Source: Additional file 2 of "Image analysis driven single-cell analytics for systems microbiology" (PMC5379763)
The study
The authors develop BaSCA, a software pipeline that finds, outlines and tracks individual bacteria and groups of bacteria in time-lapse movies and measures properties of each cell, such as length, area and division time. They test it on movies and still images from several laboratories.

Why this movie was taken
It is one of the two raw input movies used to test the software, shown without any outlines or colour overlay. It follows single cells of Salmonella enterica serotype Typhimurium by phase-contrast optical microscopy; the authors count four single cells at the start. There is one panel and no fluorescent marker; cells appear dark on a grey background. The paper gives 86 original images, one every 5 min (about 7 h in total), at 1360 x 1024 pixels; the video file has 516 frames, so images are probably repeated. No clock or scale bar is visible in the frames supplied. Strain details, medium and temperature are not given in this text.

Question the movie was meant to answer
What does each of the starting cells do over the recording, and how similar are they to one another in timing and behaviour?

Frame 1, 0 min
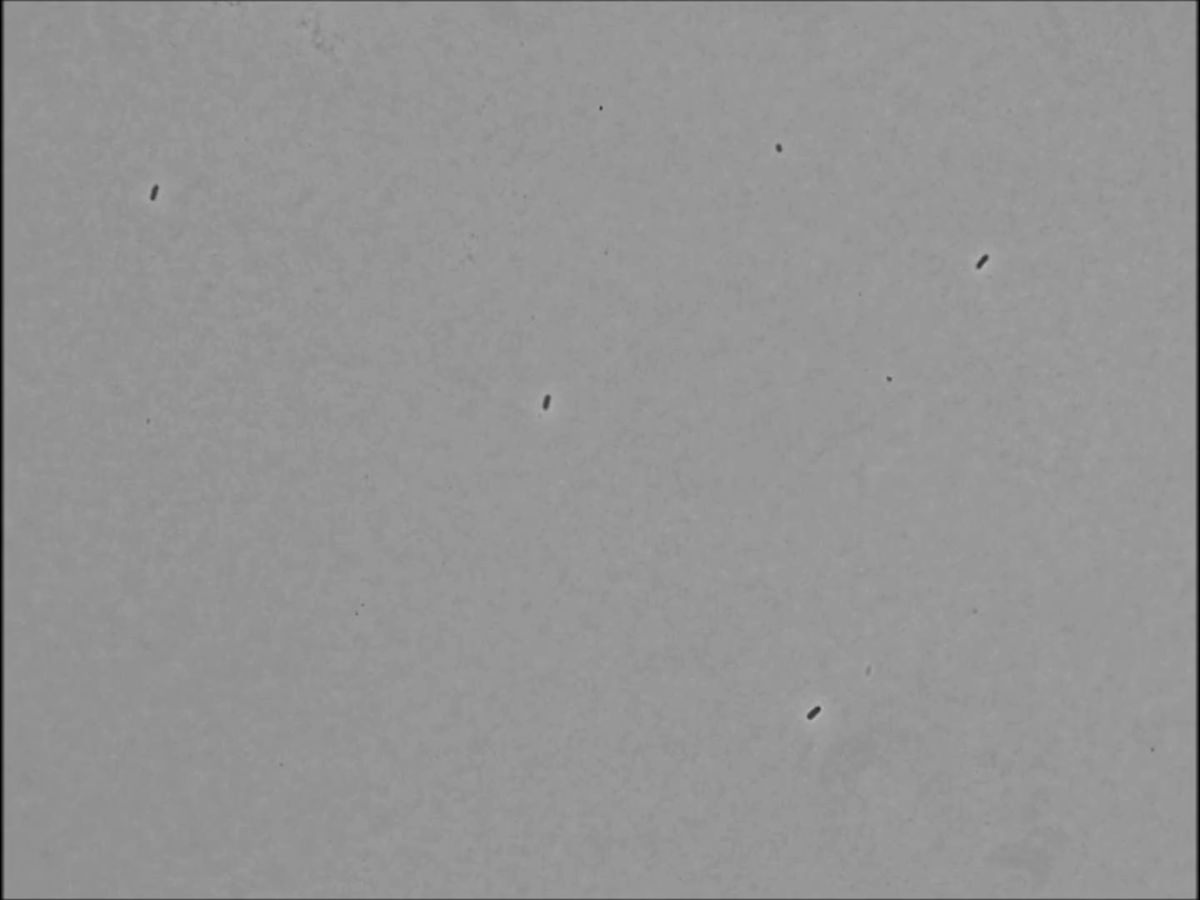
Four *Salmonella* Typhimurium cells sit far apart, each a potential founder of its own clone. They appear dark because their protein-rich cytoplasm shifts the phase of light more than the surrounding medium. In other work on this species and *E. coli*, such rods grow by inserting new peptidoglycan along the side wall, guided by MreB, while the chromosome is copied and separated. An FtsZ ring then directs septum building at midcell, giving two similar daughters. On a surface, daughters usually stay side by side, so repeated division builds a clonal microcolony. The movie asks whether each founder divides, how long it waits first, and how closely the lineages keep time.

At present the founders are short, single rods, roughly two to three times as long as wide, with no constriction resolved at midcell. This fits newborn cells or cells from a slow-growing or stationary culture, which are typically short, but one frame cannot show whether they are growing or still in lag. The two founders nearest the right side look slightly longer, so they may differ in cell-cycle stage. The smaller compact bodies are not clearly rods and may be debris or non-viable cells; whether they grow will help decide.

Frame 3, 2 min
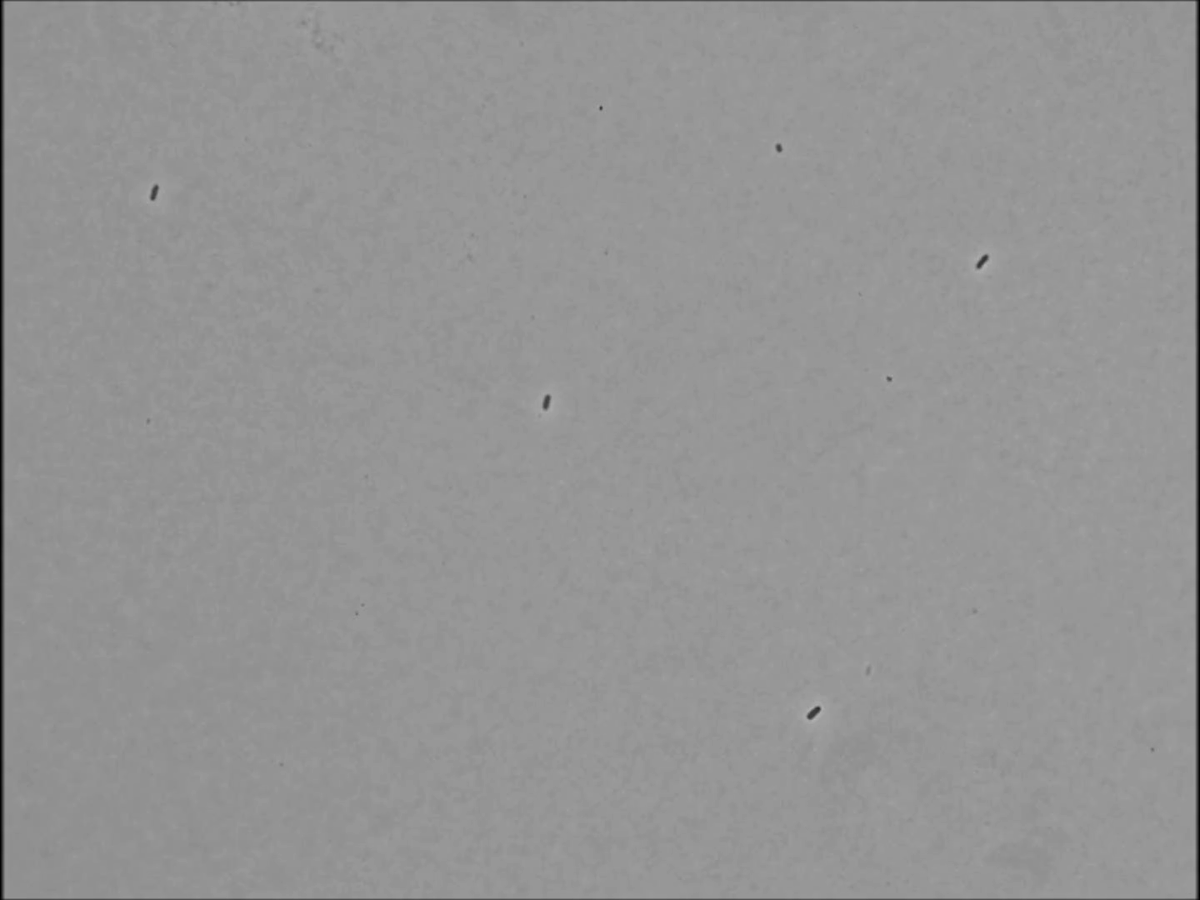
The four founders show no detectable growth, division or movement over these two minutes: each rod keeps its length, orientation and place, and none shows a midcell constriction. This does not show that they are in lag. The original images were taken 5 min apart, so these frames probably repeat a single exposure. Even a cell doubling every 30 min, used here only as an example, would lengthen by about 5% in 2 min, too little to resolve on rods this small.

For the same reason, the unchanged positions cannot yet establish that the cells are held on a surface and not swimming, although their sharp outlines suggest they are immobilised. The compact bodies are also unchanged, so their viability remains open. Telling lag from slow elongation will need a comparison across several true 5-min intervals.

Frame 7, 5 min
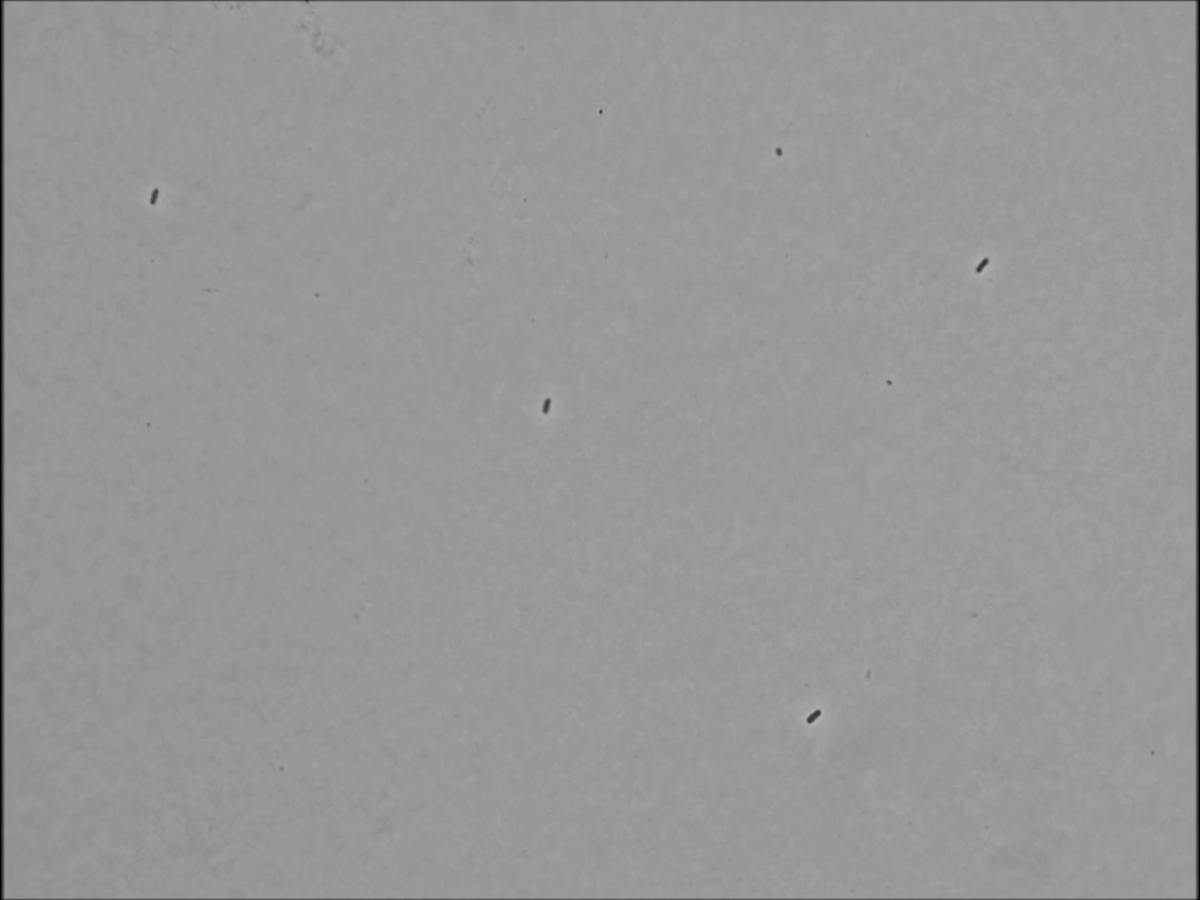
The four founders are held in place and do not swim. This is probably a new exposure, since every cell and speck has shifted by the same small amount, as expected from stage drift, yet the cells keep their spacing and the angles of their long axes. In other work, flagellated *Salmonella* swims tens of micrometres per second, and even a non-motile cell free in liquid would tumble by Brownian motion within seconds to minutes. The rods are therefore probably pressed against a gel or surface, which would also keep future daughters beside their founder.

No founder has measurably lengthened or begun a visible constriction. Lag, in which cells rebuild ribosomes and metabolism before elongating, is plausible but unproven: a 30-min doubling time, again only an example, would add about 12% in 5 min, close to the limit of what these small rods can reveal. The compact bodies also show no growth, so their viability remains undecided.

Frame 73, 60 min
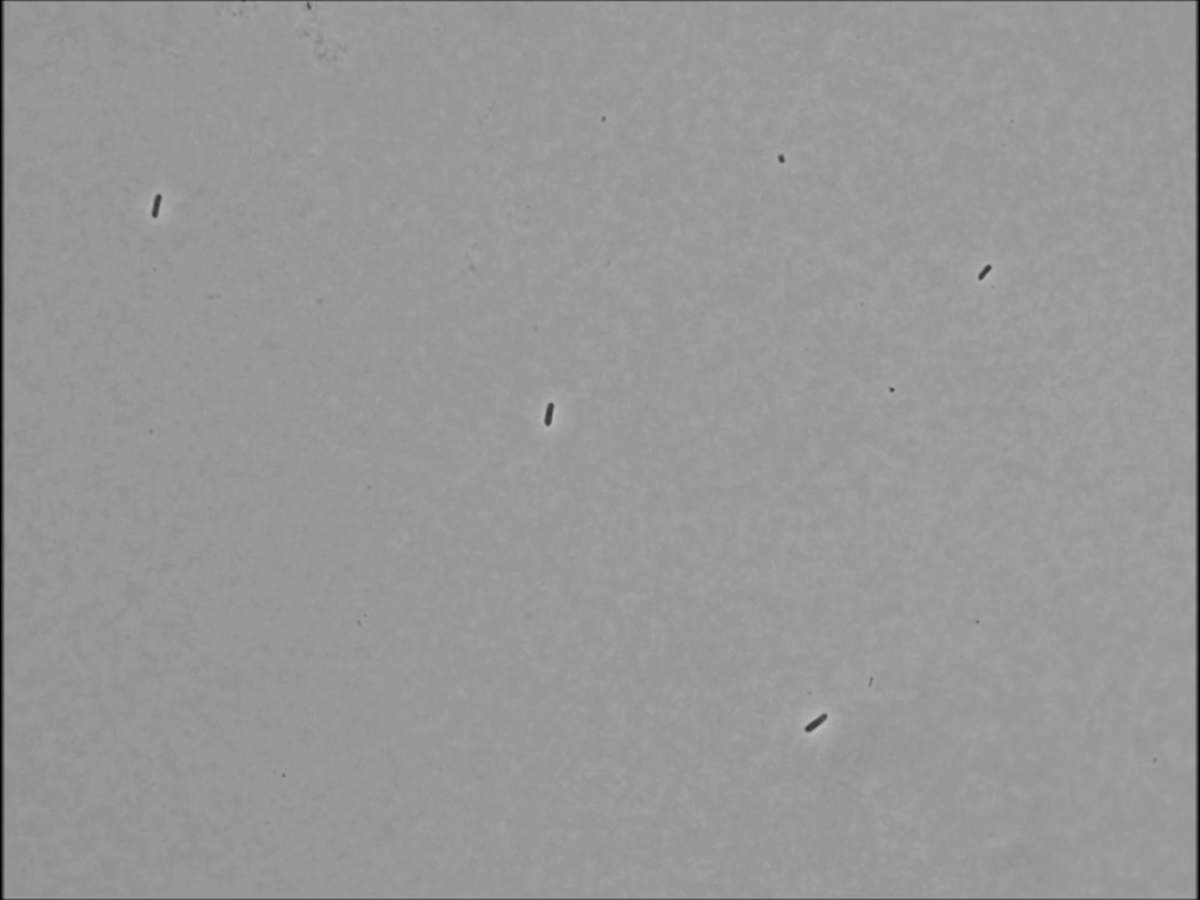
Three of the four founders are elongating, while the founder farthest right has not measurably grown. The left, central and lowest rods are now roughly 50-60% longer, with little change in width, as expected if new wall goes into the side wall and not the poles. Their lengthening is gradual and starts early: each is already about 10% longer by 15-20 min, a pace that would take roughly 80-95 min to double the cell. This looks less like a silent lag followed by a switch than like a slow start, in which the cells probably rebuild ribosomes and metabolism while they already expand their envelope. None shows a resolved midcell constriction, so no division is visible yet.

The right founder shares the same field, so a general lack of nutrients is unlikely to explain its arrest. It may have a longer lag, be dormant, or be damaged or dead; its persistent dark contrast argues against gross lysis but does not prove viability. The slightly greater starting length of the right and lowest founders did not predict their fate. The compact bodies have not grown, favouring debris or non-viable cells.

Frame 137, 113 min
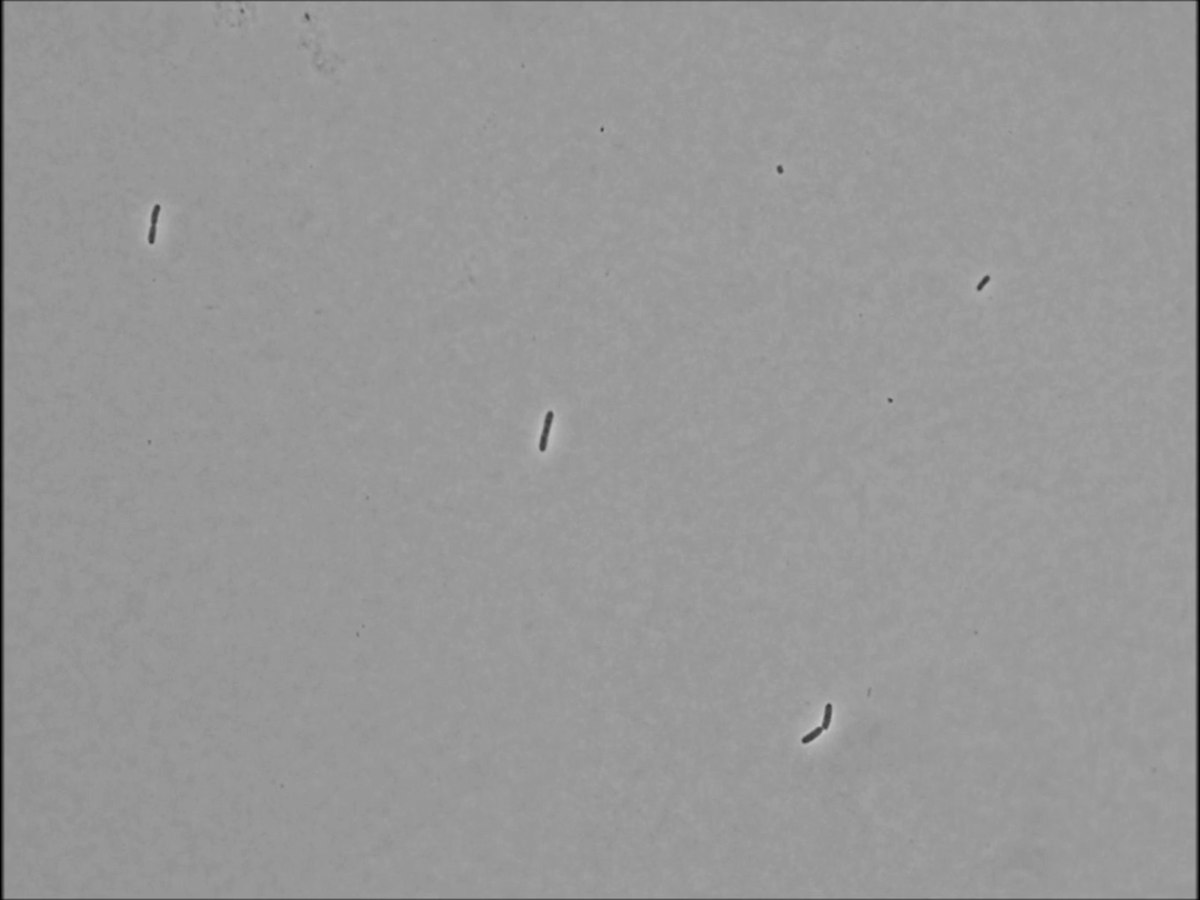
The lowest founder is the first to divide: it has roughly doubled its length since 60 min and is now two similar-length daughters joined end to end. It first bent slightly at midcell by about 85 min; a constriction showed by 95 min, a gap by 100 min, and the halves now meet at a marked angle. Probably the FtsZ-guided septum made midcell a flexible hinge, and continued elongation against surface friction buckled the pair there. Phase contrast cannot show exactly when their cytoplasms separated.

The left and central founders are about 70-80% longer than at 60 min at nearly constant width. The left has a pale break at midcell from about 105-110 min, so its septum is well advanced only some 10 min behind the lowest founder, though it has not bent. The central one is not clearly pinched. The three growing lineages thus share a programme but differ in timing, perhaps through different elongation rates or septation times.

The right founder remains unchanged, making a merely short delay less likely, though dormancy and death still cannot be separated.

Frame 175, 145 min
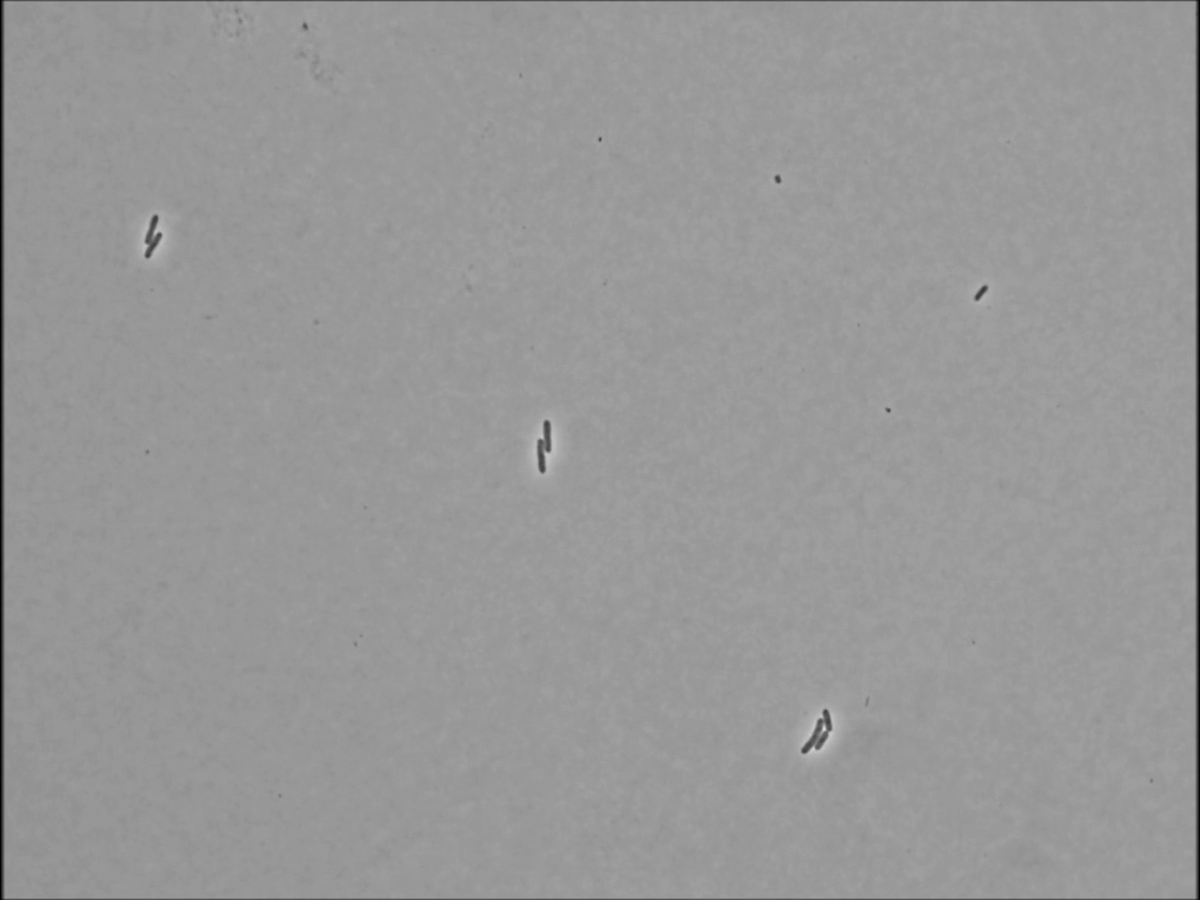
All three growing founders have now divided, and the lowest lineage has entered its second round while the right founder remains arrested. The left founder's midcell break is deep by about 115 min, but its halves stay in line until about 130 min, when they kink and slip apart. The central founder shows its gap at about 135 min and two offset daughters by 140 min. These two were similar in length at about 110 min, but the central one grew longer before splitting, so its delay probably reflects later septation more than slower elongation.

The sister pairs do not stay end to end: as they elongate, their new poles slip past each other until the cells partly overlap side by side. In *E. coli*, adhesion concentrated at the old poles puts such pairs under tension and drives their rearrangement (PMC5856753); a similar balance of growth and adhesion probably acts here, beginning compact, clonal microcolonies.

In the lowest lineage, the upper daughter splits by about 130 min, roughly 30 min after the first visible gap, while its sister is longer but not clearly divided. Even sisters are therefore not fully synchronous. This second cycle is much shorter than the wait for the first division, as expected if the founders began growing slowly.

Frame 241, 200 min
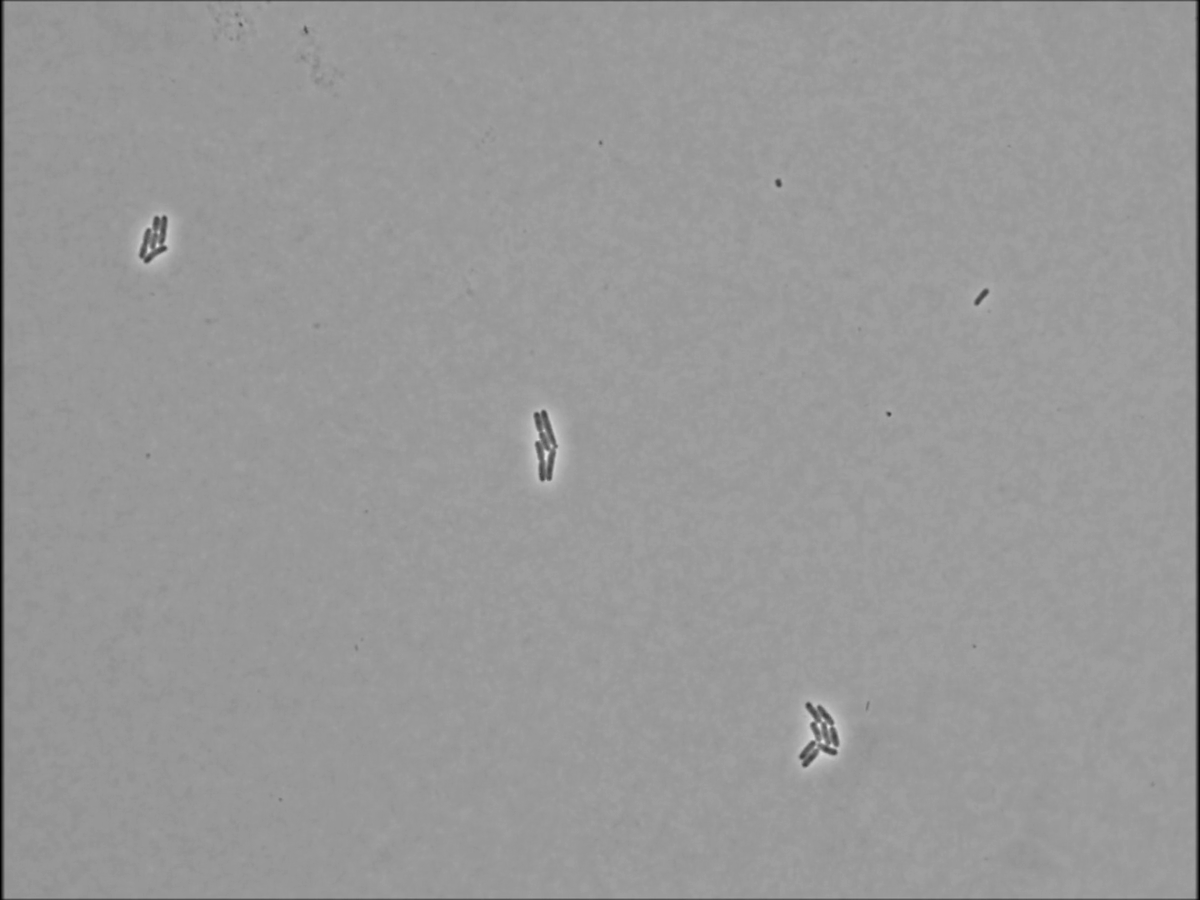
The three active lineages are now in sustained growth. The left and central clones have gone from two cells to about five or six, and the lowest from three to eight. In the lowest clone, the lagging long sister splits by about 160 min, roughly 30 min after the other, and the four cells then divide between about 170 and 190 min. The left clone's daughters divide by about 150-155 and 160-165 min, the central clone's at about 165-170 min and up to 20 min later, and both clones begin another round by about 195 min. Single cycles therefore vary from about 30 to 60 min. As a whole, the central and lowest clones now double their footprint about every 45 min and the left about every 50 min. The lowest clone's lead over the central one therefore comes from its earlier first division and not from faster growth, whereas the left clone is also growing a little more slowly.

The central sisters slide fully side by side, divide, then bow at their new septa, and the left-hand cells of this two-by-two group split again. The lowest clone folds into a V before filling in. Elongation against adhesion and friction probably drives both rearrangements.

The right founder remains arrested beside these healthy clones.

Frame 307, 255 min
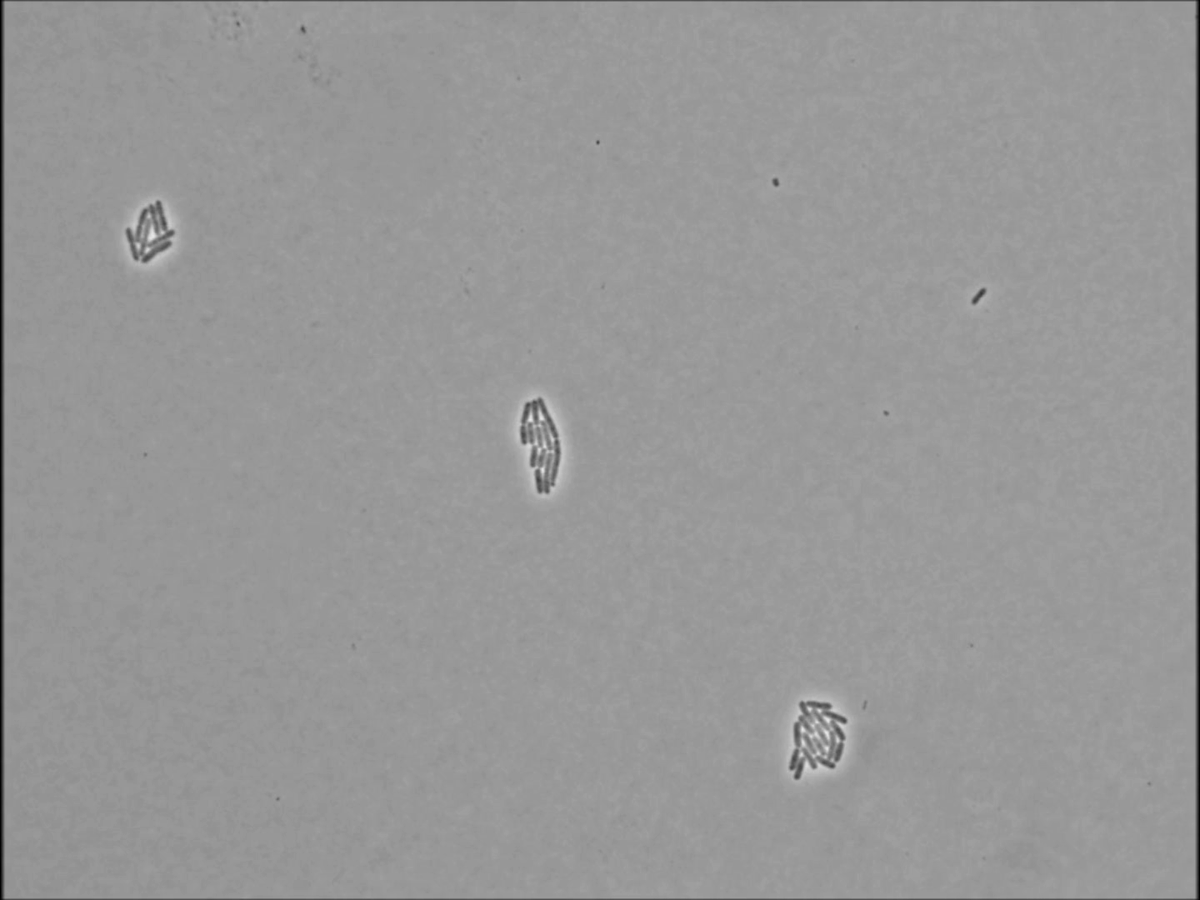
The three active clones keep growing and dividing. The lowest clone roughly doubles, from eight cells to the high teens, the central reaches about twelve, and the left about seven or eight. Crowding makes these counts approximate. The central and lowest footprints double about every 46 min and the left about every 52 min, with no clear sign of slowing. Clone size no longer follows the order of first division: the central founder divided after the left one, yet its clone is now larger.

One cell helps to explain this. In the left clone, the outer rod of the lower flank has not divided since it was born at about 165 min, although the other cells of its generation did so between about 195 and 210 min. It lengthens at first, then hardly at all after about 245 min, so one branch of this clone has nearly stopped contributing. The frames do not show why.

The clones now differ in architecture. The lowest fills its V mainly between 228 and 246 min, becoming a compact patch. The central stays elongated: cells splay along its flanks by 237 min, then the left one kinks and appears divided by 250 min. The left opens into a triangle around a cell-free gap. Chance contact angles, growth forces and adhesion probably set these shapes. Paler interior cells in the lowest clone probably reflect overlapping phase halos, not lysis.

The right founder remains unchanged after more than four hours, so deep dormancy or death looks likelier than delayed lag.

